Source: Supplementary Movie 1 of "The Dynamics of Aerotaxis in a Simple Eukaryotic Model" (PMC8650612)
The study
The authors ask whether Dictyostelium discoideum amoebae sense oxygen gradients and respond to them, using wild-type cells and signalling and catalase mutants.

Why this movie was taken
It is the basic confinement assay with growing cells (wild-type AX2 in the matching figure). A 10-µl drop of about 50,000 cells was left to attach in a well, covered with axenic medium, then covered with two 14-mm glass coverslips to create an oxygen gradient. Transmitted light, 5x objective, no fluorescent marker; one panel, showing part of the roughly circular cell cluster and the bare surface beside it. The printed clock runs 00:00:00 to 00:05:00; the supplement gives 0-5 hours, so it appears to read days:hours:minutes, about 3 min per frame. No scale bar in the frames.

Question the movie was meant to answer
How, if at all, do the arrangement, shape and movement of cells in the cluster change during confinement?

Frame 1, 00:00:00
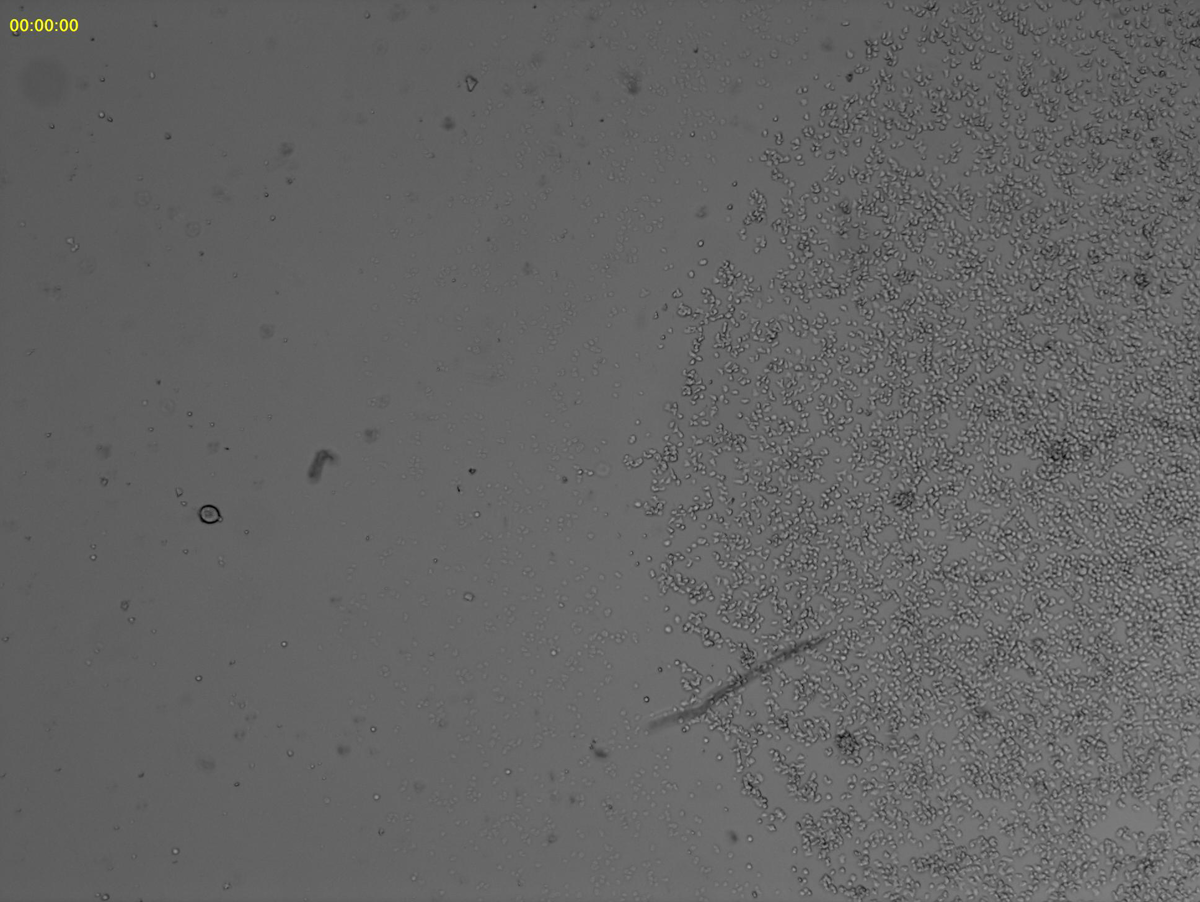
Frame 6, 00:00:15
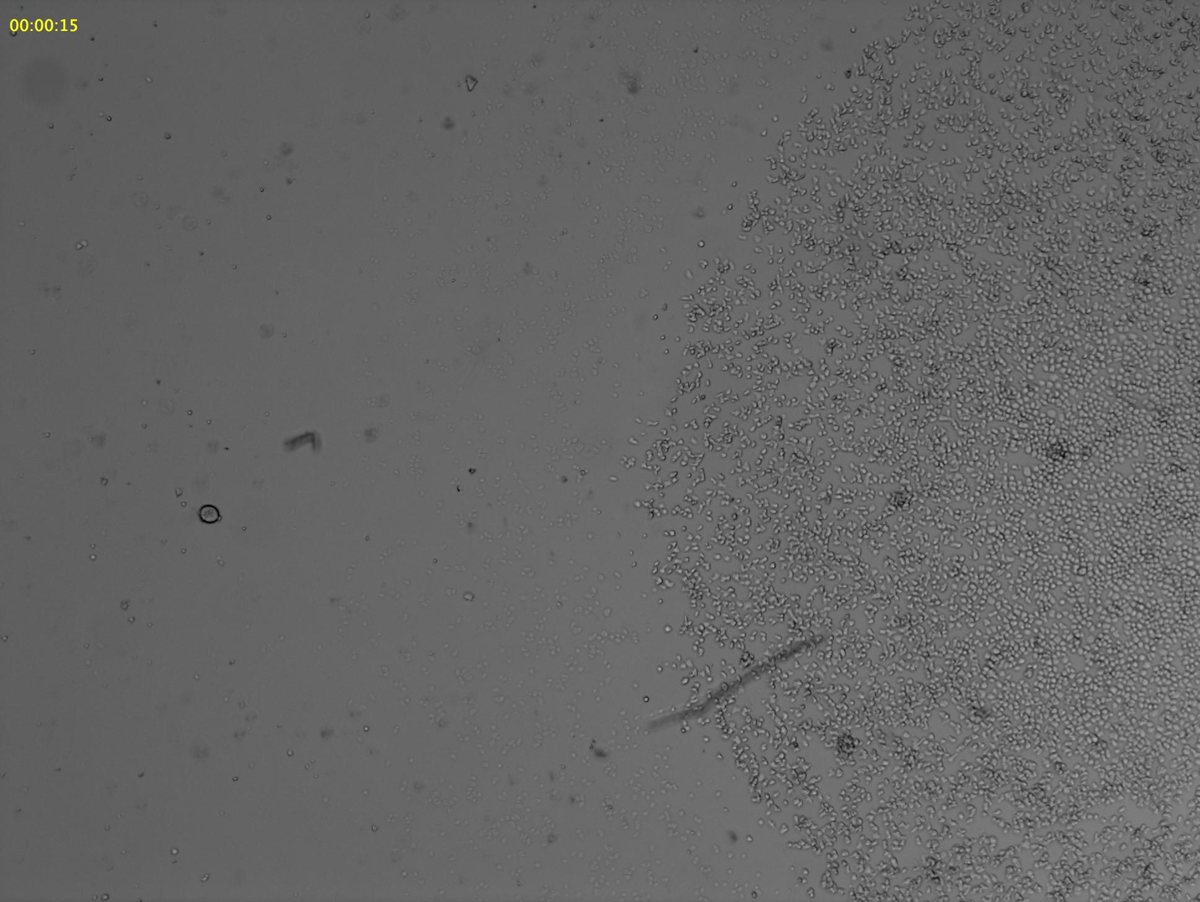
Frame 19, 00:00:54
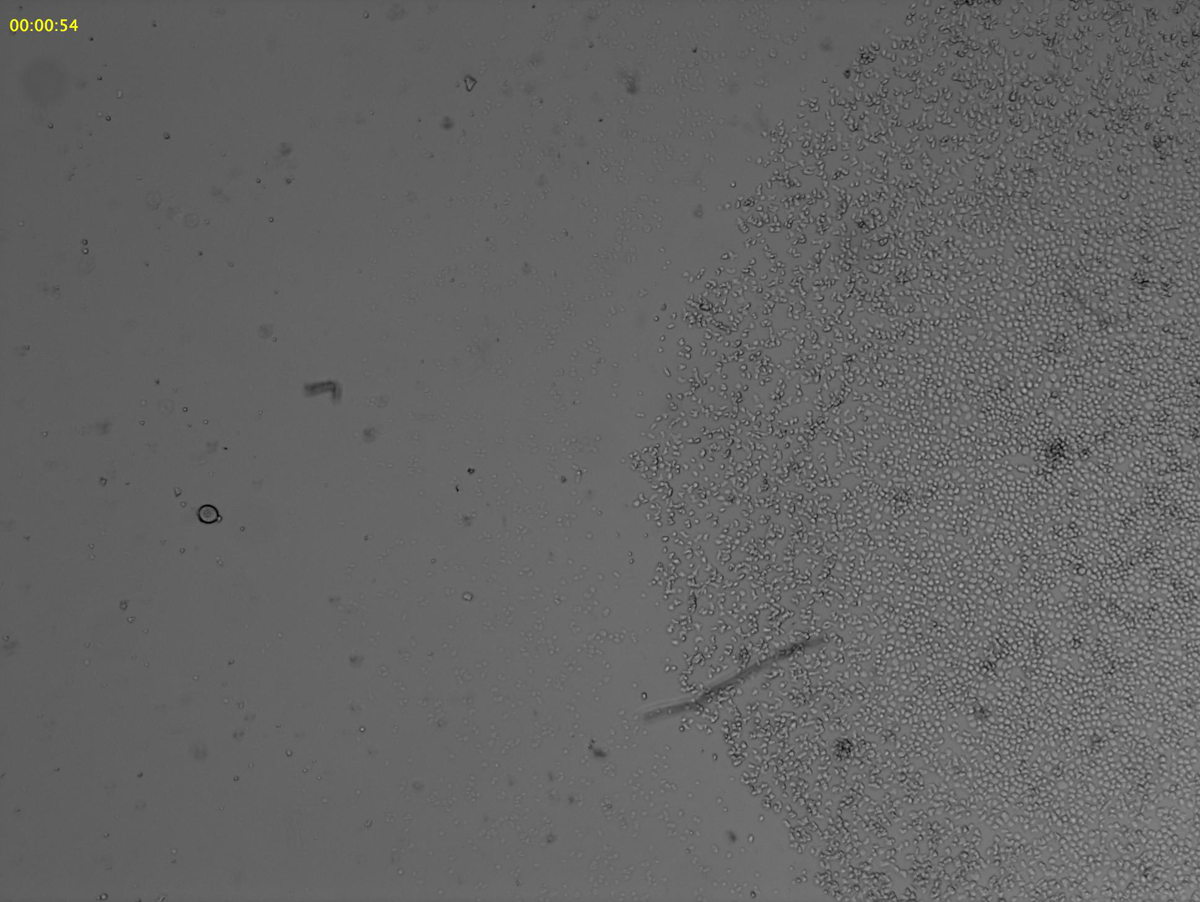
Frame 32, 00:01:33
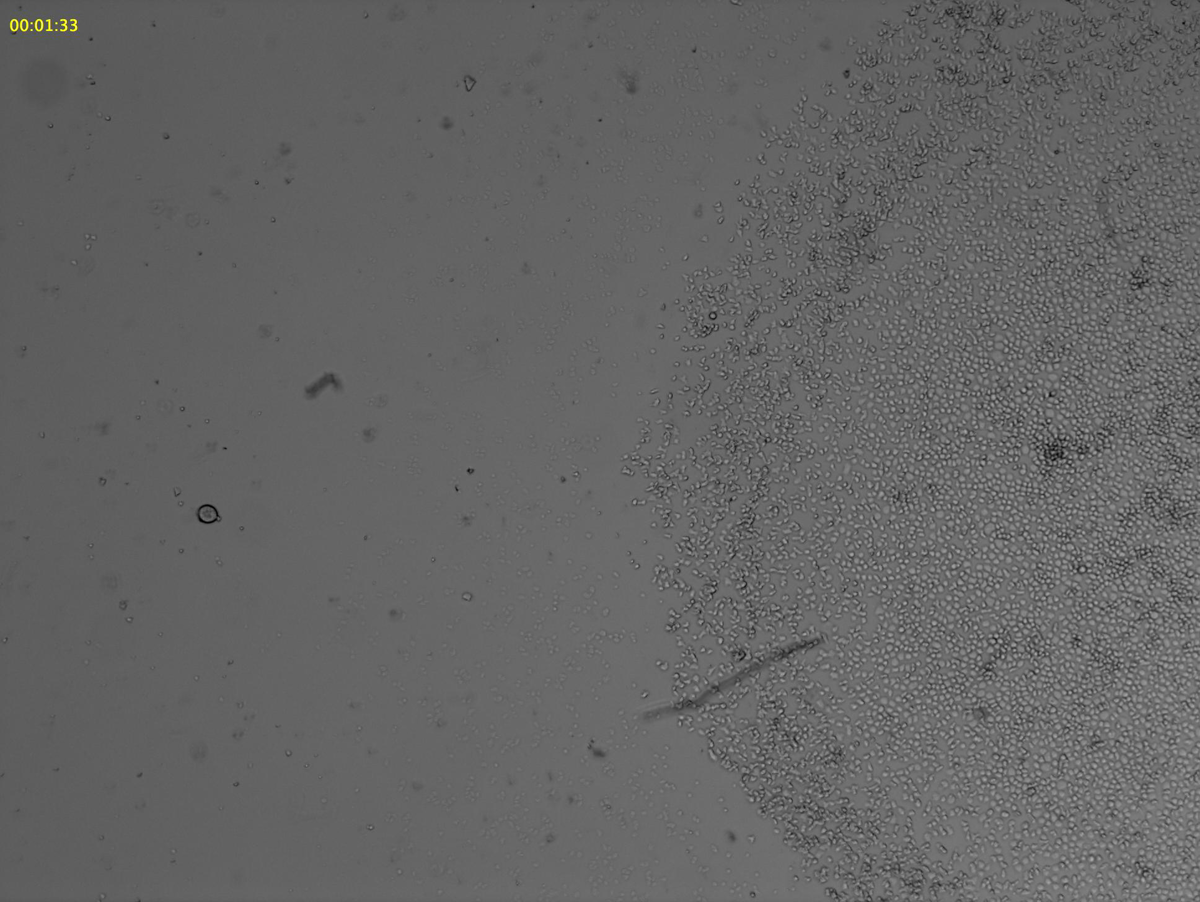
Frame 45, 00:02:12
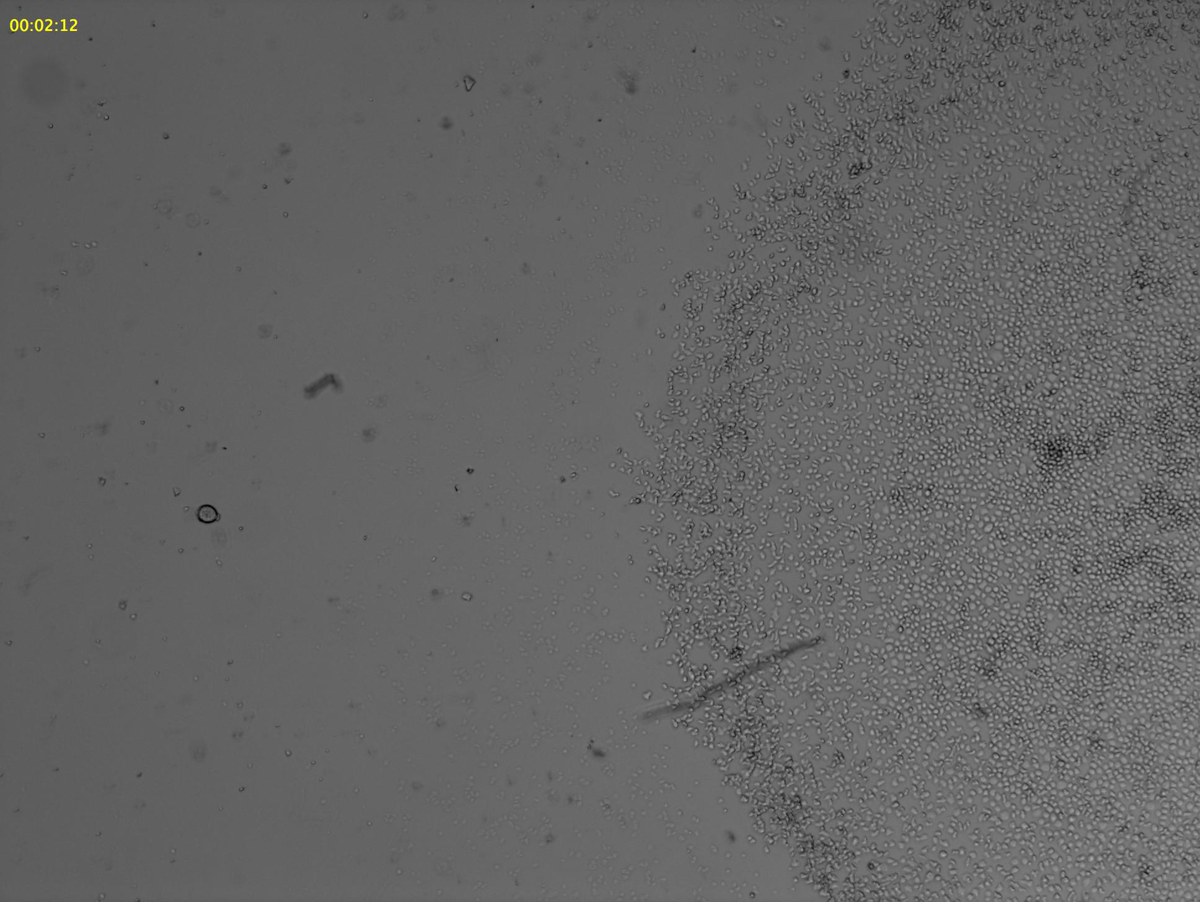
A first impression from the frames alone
A rounding and arrest front sweeps from inside to outside well before any ring exists. Seen in frames: the deepest amoebae become rounded, pale and evenly spaced within the first few frames. This state spreads outward fast and then slows, while the outer belt stays irregular and mobile and the margin hardly moves. The background asks about ring-like outward movement and does not mention this earlier transition, which sets the boundary where the ring later condenses. Established: Dictyostelium is aerobic, and respiratory block rounds its cells. Inference: the front may be a live readout of near-anoxia spreading through the patch, a fast respiratory phase that precedes the slower migratory response. It could also come from coverslip settling or a secreted factor.

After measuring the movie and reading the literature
Rounding-and-stalling wave crosses amoeba patch before ring forms
In a covered, crowded patch of amoebae, cells in the middle round up and almost stop, and this state spreads outward, at first faster than cells crawl, before the known escaping ring of cells appears.

The tests that would settle the cause cannot be run on these files: there is no oxygen image of this field, no uncovered movie and no series of cell numbers. What follows is a seen time course with an inferred cause.

Amoebae were trapped in a dense disc under glass. The authors describe a ring of cells that forms after about an hour and heads for oxygen. This movie shows an earlier change. At the first frame most cells are irregular and change place completely between frames three minutes apart; only the inner 160 px or so (about 0.3 mm) is already calm. Calm then spreads outward. At mid depths cells draw in, become round and bright, and almost stop; the same field can be watched switching. At 310 px depth correlation climbs from 0.25 to 0.81 in about 20 min, while the outer 100 px stays mobile for over an hour. The order holds in three of three sectors. Drift and blur do not explain it.

The boundary moves at about 9 px/min at first, 2 by 15-30 min and under 1 after an hour. By my scale estimate the start is near 19 um/min, several times crawling speed, so a condition spreads rather than cells; after 15 min the speeds are similar and this argument lapses. In the most crowded centre rounding is not clean in the measurements, and arrested cells still creep. The ring's first density peak comes at 90 min, about 70 px outside the front: the change precedes the ring, but does not evidently place it.

Outward spread recurs in both comparable movies, one patch each. Starved cells stay calm. In Movie 2 the calm is largely lost by 50 min while contrast falls, so focus may contribute.

Oxygen loss is my best guess (65%). Order, timing and starved cells fit. Against it, the density trend is confounded with position; the source's sensor read about 3% in the bulk, as quoted and disputed in the commentary; the Lyon group found faster movement at 0.4% oxygen; and a secreted factor or tilted cover remains possible.

The source reports the end state, and Fig 1A at 1 h shows it, but motility is plotted only at 270-300 min. I could not view the supplementary oxygen images. New here is the time course of a known state, in three patches.

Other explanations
1. Secreted factor, acid or CO2 building up under the cover (about 20%). For: same geometry, same density trend, fits starved cells. Against: no direct evidence; the authors also cannot exclude a repellent. Untested.

2. Cover settling, tilt or compression (about 8%). For: the vertical asymmetry (lower sector's front up to about 70 px further out), and y predicts arrest time better than density does. Against: compression should flatten cells, not round them; the authors' equal-weight medium control gave no confined response, data not shown, though it does not mimic contact.

3. Crowding or jamming (about 5%). For: density is higher inside and spot counts rise about 40% at 300-360 px within 30 min (8.94 to 12.4 per 1000 px). Against: some of that rise is rounded cells separating into countable spots; textured area rises much less (for example 0.38 to 0.42), and gaps remain between arrested cells.

4. Focus or illumination (about 2% in the main movie). Against: steady bare surface, blur-resistant, visible cell by cell. In Movie 2 contrast falls from 41 to 32 during the release, so focus could explain part of that release.

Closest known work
Nearest: the source, PMC8650612 (opened): same experiment and end state. Left as new: the time course of that state (spreading, slowing, before the ring).

PMC8378850, Cochet-Escartin 2021 (opened, keyword passages only; figures not viewed): same assay with about 2,000 cells, gradients within 20 min, denser colonies form rings faster. Differs: cells behind the ring elongated at normal speed, motility raised at 0.4% oxygen; no arrest front in the passages returned.

PMC8924511, Rieu 2022 commentary (opened in full): expects a huge degree of hypoxia in 50,000-cell colonies, questions the 3-5% readings; does not mention arrest.

PMC10307954, Hirose 2023 (opened, passages): aerotaxis without mitochondrial respiration; no arrest front in passages.

PMC9925768, Carrere 2023 (opened, passages): near-anoxia shapes dense aggregates, state not frozen.

Listings only, not opened: PMC12541401 (confined E. coli organise by oxygen loss), PMC1368985 and PMC2786962 (Dictyostelium rounds and stops under cycloheximide or toxins).

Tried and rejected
Drift and brightness as causes; blur artefact (37). Bulk flow: block displacements near zero inside (30). Constant-speed and sqrt(t) fronts fit worse (10). Complete freezing: rejected, slow creep continues (30). Simultaneous rounding everywhere: not upheld in the deepest bands (10). Ring forming at the front: not upheld (30). 'Margin hardly moves': fitted radius 551 px at frame 1 and 543 at frame 26, so it holds for the stated frames; it grows to about 591-598 later (6). Density dependence: tested, right sign, confounded (37). Supplementary images: could not be opened (32).

